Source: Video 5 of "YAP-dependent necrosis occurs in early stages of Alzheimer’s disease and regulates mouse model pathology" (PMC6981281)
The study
The authors examine when and how neurons die in Alzheimer's disease, using mouse models, postmortem human brain and neurons made from human iPS cells. One protein they follow is YAP, a transcriptional co-factor that regulates cell death and survival.

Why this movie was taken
It belongs to a set of three (Movies 4-6) following YAP and amyloid-beta (Aβ) in single live neurons. The cells here are neurons derived from genome-edited human iPS cells heterozygous for the APP KM670/671NL mutation, electroporated with EGFP-YAPdeltaC (a neuronal YAP isoform) and differentiated for 6 days. No drug treatment is mentioned. Red: NucRed, nuclei. Green: EGFP-YAPdeltaC. Blue: BTA1, intracellular Aβ. The grey background looks like transmitted light, but the paper does not say so. Single panel. The methods give one image every 30 min for 36 h; the file has 71 frames. No clock or scale bar is visible in the two frames checked.

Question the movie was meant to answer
Where are the YAPdeltaC and Aβ signals in the cell, and do their position and strength, or the cell's shape, change over time?

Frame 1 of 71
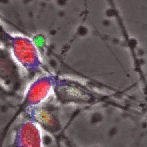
These are human iPS-cell-derived neurons carrying one copy of the APP KM670/671NL ("Swedish") mutation, which is known to favour β-secretase cutting of APP and so raise Aβ production. YAP normally shuttles between cytoplasm and nucleus, where it partners transcription factors such as TEAD. The neuronal isoform YAPdeltaC is truncated at its C-terminus, and in other work it protected neurons, through TEAD, from a slow necrosis caused by blocked transcription [PMC5709507]. Its location therefore matters: kept out of the nucleus, it could not support a survival programme there. The movie asks whether Aβ build-up accompanies such a shift, and whether cell shape fails with it.

At the start, three neurons have smooth, oval, NucRed-positive nuclei, and the two fully in view have tapered somata continuous with neurites, so they look structurally intact. BTA1 already marks Aβ in their thin perinuclear cytoplasm, concentrated at the poles where processes leave. EGFP-YAPdeltaC is not evident in these nuclei. Its strong signal fills a small round body against the uppermost neuron, without visible NucRed; this could be a swelling of that neuron, a separate cell or a detached fragment. Two neighbouring cells show weak, speckled mixed signal, too faint to assign confidently to YAPdeltaC.

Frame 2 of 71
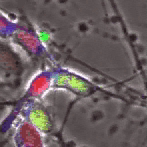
The two neighbours of the middle neuron now clearly carry EGFP-YAPdeltaC, largely overlapping NucRed in oval, nucleus-sized areas. Much of their YAPdeltaC therefore appears nuclear, where it could reach its transcription-factor partners. This resolves the faint mixed signal I could not assign earlier. Nuclear import can be that fast, but neither cell showed a bright cytoplasmic pool to import from, and both brightened together within one interval, so a change of focus or display threshold is at least as likely as new import or synthesis.

BTA1 now marks Aβ along the thin process between the upper and middle neurons and in the process at the middle neuron's opposite pole. Aβ-containing vesicles may be entering neurites, though focus could also contribute. The upper neuron's NucRed is dimmer and its soma narrower as another BTA1-positive cell comes into view beside it. The YAPdeltaC-filled round body stays against this neuron as it shifts, suggesting adhesion. Somata and neurites remain intact.

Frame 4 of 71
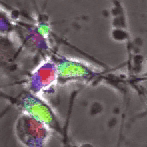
The middle neuron is pulling in the thick, BTA1-positive process at its lower pole. The process shortens sharply within one interval, and by now the soma is compact and angular with a brighter halo, suggesting a thicker, less spread cell. BTA1 signal now flanks the nucleus, so Aβ-bearing cytoplasm was probably drawn back with the process, weakening my idea of vesicles spreading into neurites. Actomyosin contraction could do this, during ordinary movement of a young neuron or as early loss of adhesion; its compact, NucRed-positive nucleus does not yet show death.

The lowest neuron changes more strongly. Its tapered soma becomes a broad, round outline, with the shrunken NucRed area pushed to one side of a reporter-poor, granular region. This could be cytoplasmic swelling or rounding; it has no visible YAPdeltaC, so the change does not need the reporter.

Both YAPdeltaC-expressing neighbours keep the reporter mainly over NucRed, but a fainter pool at one pole overlaps BTA1, placing some YAPdeltaC in Aβ-containing cytoplasm. The lower neighbour strengthens steadily; the other dips before recovering, so its brightening is not yet a trend. The round body now shows slight mixed signal, possibly NucRed, which would favour a small cell or nucleus-containing fragment.

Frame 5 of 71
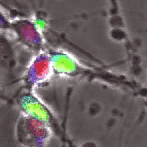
The upper YAPdeltaC-expressing neuron is now rounding up, as the middle neuron did earlier. Its soma shortens from a spindle to a compact oval within one interval and gains a brighter halo, while a thick process still anchors it on the far side. The upper and middle neurons, this neighbour and the round body also shift together while nearby background bodies barely move, so adhesion and neurite tension probably couple them, with actomyosin pulling.

In many adherent cells, rounding drives YAP out of the nucleus. Here YAPdeltaC stays mainly over NucRed; its stronger signal may partly reflect a thicker cell. The pole facing the middle neuron now shows stronger YAPdeltaC-BTA1 overlap, which could be Aβ-containing cytoplasm gathered there as the cell contracts, but is not evidence of export.

The upper neuron's nucleus is a broad oval again, so its earlier narrowing and dimming were reversible, probably orientation or focus. The round body's possible NucRed has not held up.

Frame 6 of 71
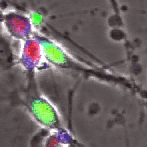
The upper cluster and the lower pair are now moving apart while the background bodies barely move, so this is cell motility rather than field drift. The upper cells travel more than half a soma length and the lowest neuron most of one, but the lower YAPdeltaC-expressing neuron slides only about a quarter. A broad, faint process spans the gap from the middle neuron's lower pole, probably stretched as the cells separate. The lowest neuron now has a rounded soma with a smooth, dark, reporter-poor bulge against one side, which fits a swelling filled with watery cytoplasm or an enlarged compartment.

The upper YAPdeltaC-expressing neuron has become a spindle again, still aligned with its thick, anchored process, so its rounding was reversible and does not indicate early death. Cycles of soma contraction and extension fit migrating young neurons, in which actomyosin and microtubule motors carry the nucleus forward.

YAPdeltaC stays mainly over NucRed in both cells through these shape changes. The lower one widens, and its YAPdeltaC-BTA1 pole shrinks to a faint edge; its Aβ-containing cytoplasm may have been redistributed or hidden by the nucleus, so this need not mean Aβ clearance or YAPdeltaC import. BTA1 gathers at the middle neuron's lower pole, again moving with its cytoplasm.

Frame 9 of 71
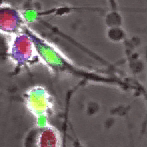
The lower YAPdeltaC-expressing neuron loses its spread shape abruptly. It stays a smooth spindle until the last half hour, then rounds up inside a very bright halo with lumpy edges. A small YAPdeltaC-filled body without visible NucRed appears between it and the lowest neuron. This is probably cytoplasm in a bleb or retracting process, giving the first clear non-nuclear YAPdeltaC pool, though a detached fragment is possible. Most YAPdeltaC still overlaps NucRed, whose relative contribution has risen, consistent with nuclear compaction or simply a thicker cell. BTA1 overlaps YAPdeltaC at the opposite pole. Early death, strong contraction or mitotic rounding of a residual progenitor could each explain this; recovery or fragmentation would help decide.

The upper YAPdeltaC-expressing neuron instead elongates gradually. Its BTA1-positive pole draws out into a tapered process while YAPdeltaC stays over the nucleus, fitting extension. The middle neuron's broad gap-spanning process gives way to finer ones, suggesting retraction, while its Aβ remains perinuclear.

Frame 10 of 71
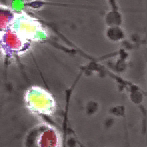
The upper YAPdeltaC-expressing neuron abruptly contracts toward the upper cluster. Within one interval its long spindle becomes a compact soma with an intense halo, and its thick anchored process is replaced by a thinner one with a swollen end. An adhesion probably gave way, letting actomyosin tension pull the soma in; the nearby neurite junction has shifted the same way. The gradual elongation I read as extension may therefore have been partly stretching under tension.

YAPdeltaC now forms a distinct patch with little NucRed at the pole where this process leaves, and overlaps BTA1 at the opposite pole, with mixed YAPdeltaC-NucRed between. This could be cytoplasm gathered by contraction rather than nuclear export; the halo washes out the overlay, so strengths are unreliable.

The lower YAPdeltaC-expressing neuron smooths into an oval and its small YAPdeltaC-filled body disappears, favouring a reabsorbed bleb or process over fragmentation. It remains rounded, with YAPdeltaC largely over NucRed, so early death or mitotic rounding remains possible.

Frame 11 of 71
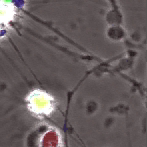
The upper cluster lurches away from the lower cells, carrying most of its somata out of view while the background bodies stay nearly still. The middle neuron's fine process lengthens, its far end still near the lower YAPdeltaC-expressing neuron, so the somata probably travel while attached neurites stretch or pay out. The swollen end of the upper YAPdeltaC-expressing neuron's process and the neurite junction move the opposite way, so their earlier shift toward the cluster was not sustained pulling; outgrowth or tension from the far side could move them. That neuron's polar YAPdeltaC patch is no longer distinguishable, leaving export unsupported.

The lower YAPdeltaC-expressing neuron contracts further from a smooth oval into a ball with a ragged, brighter margin, so its smoothing was not recovery. The visible YAPdeltaC–NucRed overlap shrinks to a central core, but halo obscures the rim, where BTA1 overlap nearly vanishes, so neither nuclear condensation nor Aβ loss can be inferred. Renewed cortical contraction or blebbing is likely; early death and mitotic rounding both remain possible. The lowest neuron changes little.

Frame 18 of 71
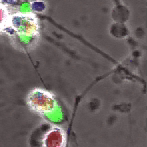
The lower YAPdeltaC-expressing neuron is redistributing its reporter into cytoplasm. As its halo fades, YAPdeltaC brightens across the soma, then a smooth YAPdeltaC-only lobe emerges and enlarges over the following frames. NucRed remains one mass at the opposite end, where YAPdeltaC relative to NucRed falls to about a quarter within 1.5 h. A nuclear fall coinciding with a lobe that persists, unlike the earlier bleb, is the best evidence so far for a shift out of the nucleus. Nuclear export or a leaking nuclear envelope could supply the lobe, but the fading halo could also unmask cytoplasm already there. Absence of division over some 4.5 h weakens mitotic rounding. The lobe could be a swelling, as in necrotic ballooning, or cytoplasm reextending.

The upper YAPdeltaC-expressing neuron, back in view as the cluster returns, shows a similar arrangement, so its earlier polar patch may have been real. A smooth, grey rim almost without reporter also forms around the base of its process. In both cells BTA1 overlap lies largely outside the lobes, giving no sign that YAPdeltaC there is bound to Aβ. The lowest neuron's nucleus stays oval.

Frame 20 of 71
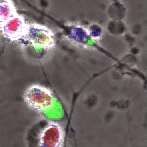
A BTA1-filled cell leaves the upper cluster and advances along the thick neurite toward the junction, moving modestly at first, then more than two soma lengths in the last half hour. The neurite junction barely moves, so the cell probably uses the neurite as a track, though pull by an unseen process is possible. Its Aβ signal fills the body without evident NucRed, so nuclear integrity is unclear. A round BTA1-positive body and a small YAPdeltaC-filled body travel with it, suggesting attachment.

The lower YAPdeltaC-expressing neuron's extranuclear lobe broadens slightly while NucRed stays at the other end. Slow swelling or cytoplasmic spreading fits better than a brief bleb, but export remains unproven. The upper YAPdeltaC-expressing neuron differs: its lobe shrinks as a grey, rounded bulge almost without reporter becomes clearer around the process base. This could be ballooning or a thin lamella. Its soma advances toward a small bead on its fine process, while the bead moves back toward the soma.

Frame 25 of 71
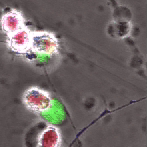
The lower YAPdeltaC-expressing neuron loses most of the reporter still over its nucleus: relative to NucRed it falls to about a quarter in 2.5 h. Its lobe meanwhile broadens by about a fifth without losing total signal, which fits continued transfer from nucleus to cytoplasm with slow swelling or spreading; the halo could mask part of the nuclear signal. NucRed stays whole.

The upper YAPdeltaC-expressing neuron's lobe widens again within an hour and then holds, so its shrinkage was temporary. The grey, reporter-poor bulge persists beside it for over 2 h, making a brief bleb unlikely. An expanded ER, known in other work from neurons dying of blocked transcription [PMC5341362], would exclude cytosolic reporter, but a thin lamella could look similar.

The BTA1-filled cell continues past the junction and leaves view within 2 h. Its round BTA1-positive companion detaches and wanders over neighbouring bodies, so it was only loosely attached. The junction goes the cell's way: the bent branch straightens and sweeps sideways, so the neurites are under tension, and my passive-track reading was incomplete. BTA1 becomes visible along the straightened branch; Aβ entering it is possible, but focus could also reveal it.

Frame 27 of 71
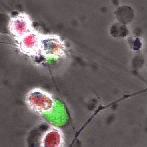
The upper cluster slides past the background bodies by about a third of a soma width, mainly sideways and only slightly toward the lower neurons. Two processes come into view behind the middle neuron, consistent with somata pulled or crawling while neurites trail. A thin, bead-tipped process that the middle neuron has carried for about 3 h is no longer clear, probably retracted, though focus could hide it. The neurite junction moves against the general shift, so tension on it continues to change.

The upper YAPdeltaC-expressing neuron's lobe shrinks stepwise over both intervals, while the grey, reporter-poor bulge persists. Cytoplasm may be withdrawing or being displaced, but the bright halo hides the lobe's base, so reporter loss is unproven. The lower lobe stays large and smooth, without bursting, and NucRed remains at the opposite end.

BTA1 fades along the straightened branch, weakening my idea of Aβ entry. The round BTA1-positive companion left behind by the departed cell appears to settle against a background body, so the compact BTA1 signal there probably arrived with it and is not new Aβ accumulation.

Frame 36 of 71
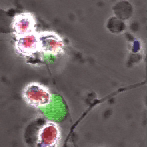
Both YAPdeltaC-expressing neurons settle into a nearly stationary state, with a persistent YAPdeltaC-rich lobe beside a NucRed-positive region. Over about 4.5 h the lower lobe does not burst and spreads by less than a tenth, so any swelling has slowed. The upper lobe widens again early and then fluctuates, so its stepwise shrinkage was not lasting withdrawal. The grey bulge beside it persists but becomes fainter.

The upper cell's NucRed region now loses nearly all its YAPdeltaC overlap, as the lower cell's had largely done before; there only a residual tint disappears. This fits falling nuclear YAPdeltaC in both, but neither lobe brightens in return at this stage, and the lower one dims by about a fifth. Spreading of the lobe explains part of that; reporter loss, bleaching or halo masking remain possible, and export is unproven. NucRed does not fragment.

The upper and middle neurons remain rounded, drawing slightly toward the lower pair, while the neurite junction smooths under changing tension. BTA1 fades from the dark body beneath the middle neuron but stays in the isolated body that settled earlier, so local BTA1 changes do not track YAPdeltaC. BTA1 at the lowest neuron's pole may only have come into view.

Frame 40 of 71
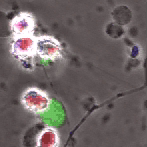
The two YAPdeltaC-expressing neurons diverge again. The upper one's lobe holds for half an hour, then shrinks to a shallow cap at the process base. NucRed gains no visible YAPdeltaC overlap in return, giving no sign of nuclear re-import. Cytoplasm may be withdrawing behind the halo, or reporter may be leaking or degrading; the gradual loss argues against sudden rupture. Its NucRed patch also becomes smaller, but halo and focus prevent reading this as condensation. Because this lobe has shrunk and recovered before, commitment to death remains unproven.

The lower neuron's lobe stays smooth beside unbroken NucRed and still broadens, by about a tenth. Its total reporter signal hardly changes, so the same extranuclear pool is being spread thinner, as in slow swelling or flattening, with no sign of leakage.

The uppermost and middle neurons draw slightly away from the lower pair, while the upper YAPdeltaC-expressing neuron hardly follows, suggesting local contraction or looser contact. BTA1 comes and goes in the dark body beneath the middle neuron, so its earlier fading was not lasting Aβ clearance.

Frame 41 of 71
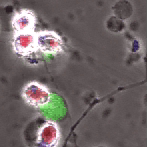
The uppermost and middle neurons settle back toward the lower pair. The whole field shifts together this time, but these two lag behind the background bodies, so relative to the dish they undo much of their previous withdrawal. That withdrawal was therefore probably one of the cluster's tension fluctuations, not lasting loss of contact.

The BTA1-positive dark body beneath the middle neuron slides sideways toward the upper YAPdeltaC-expressing neuron's process base and flattens. A short dark strand already joined the two, so the body is probably tethered debris or a swelling being drawn in by that strand, though movement of the middle neuron could also displace it.

The upper neuron's YAPdeltaC cap stops shrinking, while its small NucRed patch still shows no clear YAPdeltaC overlap. The lower neuron's lobe and nucleus keep their arrangement, so its extranuclear pool remains stable. BTA1 reappears at the lowest neuron's pole as the shift brings that pole into view, so this is not new Aβ accumulation.

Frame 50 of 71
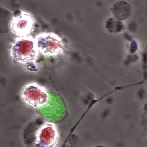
The upper YAPdeltaC-expressing neuron is losing most of its remaining extranuclear reporter. Its cap holds for about 2 h, fades over the next hour or two and ends as a thin remnant among dark granules at the process base. NucRed gains no lasting YAPdeltaC overlap, so re-import is unsupported. Slow leakage or degradation is plausible, but the cap could also be withdrawn beneath the halo. The lower neuron's lobe stays large and smooth, dimming only by about a tenth, so these two cells still follow different courses.

The uppermost and middle neurons first move together toward the lower pair, by about a third of a soma in 2 h. The uppermost then jumps partly back within half an hour while the middle stays, opening a gap, so the contact between them probably gave way under tension. In the last half hour the middle neuron's halo thins and its NucRed area looks larger and deeper, probably because the soma flattens and uncovers its nucleus; swelling is less certain. The uppermost neuron instead shows a smaller NucRed core inside a closed halo, fitting tighter rounding, without proving condensation.

The BTA1-positive dark body returns beneath the middle neuron and travels with it, so it is probably attached there, not being drawn in by the upper neuron's strand.

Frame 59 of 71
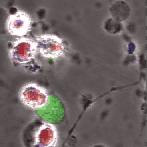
Over these 4.5 h the neurons mostly hold their altered states, without visible lysis or nuclear fragmentation. The upper YAPdeltaC-expressing neuron's remaining cap keeps flickering and ends as a few specks on a dark granule at the process base. A pale YAPdeltaC tint sometimes appears within the adjoining halo, so some reporter probably persists at the cell edge, and my reading of reporter loss was too strong. NucRed there still gains no lasting YAPdeltaC overlap.

The lower neuron's lobe keeps its size beside unbroken NucRed, so its extranuclear pool is stable; its changing speckle is no more than frame-to-frame noise.

The middle neuron's large NucRed area persists, favouring lasting flattening over a brief focus change. The uppermost neuron stays tightly rounded and edges slightly away. The BTA1-positive body beneath the middle neuron flattens into a ragged granular patch within half an hour and stays there, fitting attached debris or a degenerating swelling. BTA1 elsewhere shows no sustained build-up accompanying YAPdeltaC changes.

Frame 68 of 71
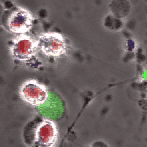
The uppermost neuron leaves its tightly rounded state. Within about an hour BTA1 spreads from a tiny core to cover much of its visible soma, with NucRed pushed toward one side. By an hour later the halo has opened and a smooth, grey, reporter-poor bulge stands on the side away from the cluster, persisting for about 2.5 h. This could be slow ballooning, perhaps of expanded ER as in YAP-deprived neurons, or a thin lamella re-spreading. The BTA1 rise is the most sustained here so far, but the thinning halo may have unmasked Aβ already present, so accumulation is unproven. NucRed does not fragment, and without evident YAPdeltaC this cell cannot link the bulge to reporter loss.

The lower YAPdeltaC-expressing neuron keeps its lobe and nucleus unchanged, and the upper one's residual specks only flicker, so their states are stable. A bright YAPdeltaC-filled body reaches the distal neurite and its debris; without visible NucRed, it could be a cell, swelling or fragment.

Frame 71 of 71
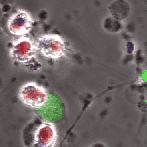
Over this last hour and a half, the neurons hold their altered states. Almost all movement is a small shift shared with the background bodies. The lower YAPdeltaC-expressing neuron ends with its large, smooth lobe beside unbroken NucRed, some 28 h after the lobe emerged. Per area the lobe is now less than half as bright as at its peak, yet it keeps about two thirds of its peak total signal. Spreading accounts for much of the dimming and slow bleaching, degradation or leakage for the rest; this fits a lasting extranuclear pool with an intact boundary better than rupture.

The upper neuron's YAPdeltaC specks fade from the granule at its process base within an hour, leaving barely a tint. NucRed there widens slightly, without YAPdeltaC overlap, so re-import remains unsupported.

The uppermost neuron keeps its BTA1-rich soma, and its bulge outline remains traceable, so that change was not transient. The lowest neuron's dark, reporter-poor bulge also still stands. BTA1 fades in the ragged patch beneath the middle neuron, but has done so before. A small dark body on a fine strand appears nearby and stays, perhaps a neurite tip or debris.

Overall, YAPdeltaC becomes largely extranuclear a few hours after these cells round up, without a matching sustained Aβ rise. Export and death remain unproven.

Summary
YAP can support survival transcription only from the nucleus, so the movie follows YAPdeltaC location, Aβ and cell shape in APP-mutant neurons. At 0 h the neurons are tapered, with smooth oval nuclei and BTA1-marked Aβ in the perinuclear cytoplasm. From 0.5 to 4 h, two neurons carry YAPdeltaC mainly over NucRed while the cells contract, re-extend and move, probably through actomyosin and neurite tension. The lower one rounds up at 4 h and the upper one at 4.5 h. From 7 h a YAPdeltaC-rich lobe emerges beside NucRed, and both have one by 8.5 h. YAPdeltaC over NucRed falls steeply as the lower lobe appears and is mostly gone there by about 12 h, in the upper neuron by about 17.5 h. The lower lobe broadens until about 19 h, then holds its size to 35 h while slowly dimming; the upper one fluctuates, then shrinks from about 18 h to a faint tint. Neurons without visible YAPdeltaC also round up. Movement slows after about 12 h, and neither lysis nor nuclear fragmentation is seen. The arrest fits a ballooned, failing state, but death is unproven.

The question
The movie answers this partly. YAPdeltaC changes from mainly nuclear (frames 2–9) to a lobe outside NucRed (frames 15–20), which persists in the lower neuron (frames 41, 71) but dwindles in the upper. The lower lobe loses more than half its brightness per area after its peak, but only about a third of its total signal, because it also spreads. Shape changes from spindle to rounded soma with lobe (frames 9–20). Aβ is perinuclear and polar at first (frame 1), then confined mostly to patches outside the lobes; it shows no sustained rise matching YAPdeltaC, and no persistent co-localisation in the lobes. The only lasting increase, in the uppermost neuron (from frame 61), may be unmasking. Halos and overlay make signal strengths approximate, and two reporter cells cannot establish export, cause or death.

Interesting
First, the lower neuron's lobe keeps its reporter for about 28 h without bursting. In the homozygous companion recording (Movie 4) a similar lobe grows beside the nucleus and then loses its reporter within one interval, at about 30 h, leaving NucRed in place; that looks like a sealed balloon giving way. A spread lamella is still possible here. I am confident that the lobe persists, less so of its nature. Membrane and ER markers with a dye-exclusion test, imaged in 3D, would distinguish these.

Second, grey or dark, reporter-poor bulges appear beside the lowest neuron (from about 1.5–2.5 h), the upper YAPdeltaC-expressing neuron (about 8 h) and the uppermost neuron (about 31 h). Expanded ER, known from neurons dying of blocked transcription [PMC5341362], would exclude cytosolic reporter. But in the heterozygous and homozygous ER-Tracker companions (Movies 2 and 3), similar-looking bulges carry little or no ER-Tracker, and the normal line (Movie 1) shows none in the frames checked. They may therefore not be ER, unless the dye is diluted there. My confidence is low. An ER-lumen marker, followed by electron microscopy of the same cell, would test this.

Third, rounding precedes the clear YAPdeltaC lobe by about 3 h and also affects neurons without visible reporter, so lost adhesion or tension might drive relocation. I am fairly confident of the order, but not of the cause. Blocking myosin or ROCK, strengthening adhesion, and comparing a nuclear-retained YAPdeltaC, EGFP alone and wild-type neurons would separate these possibilities.

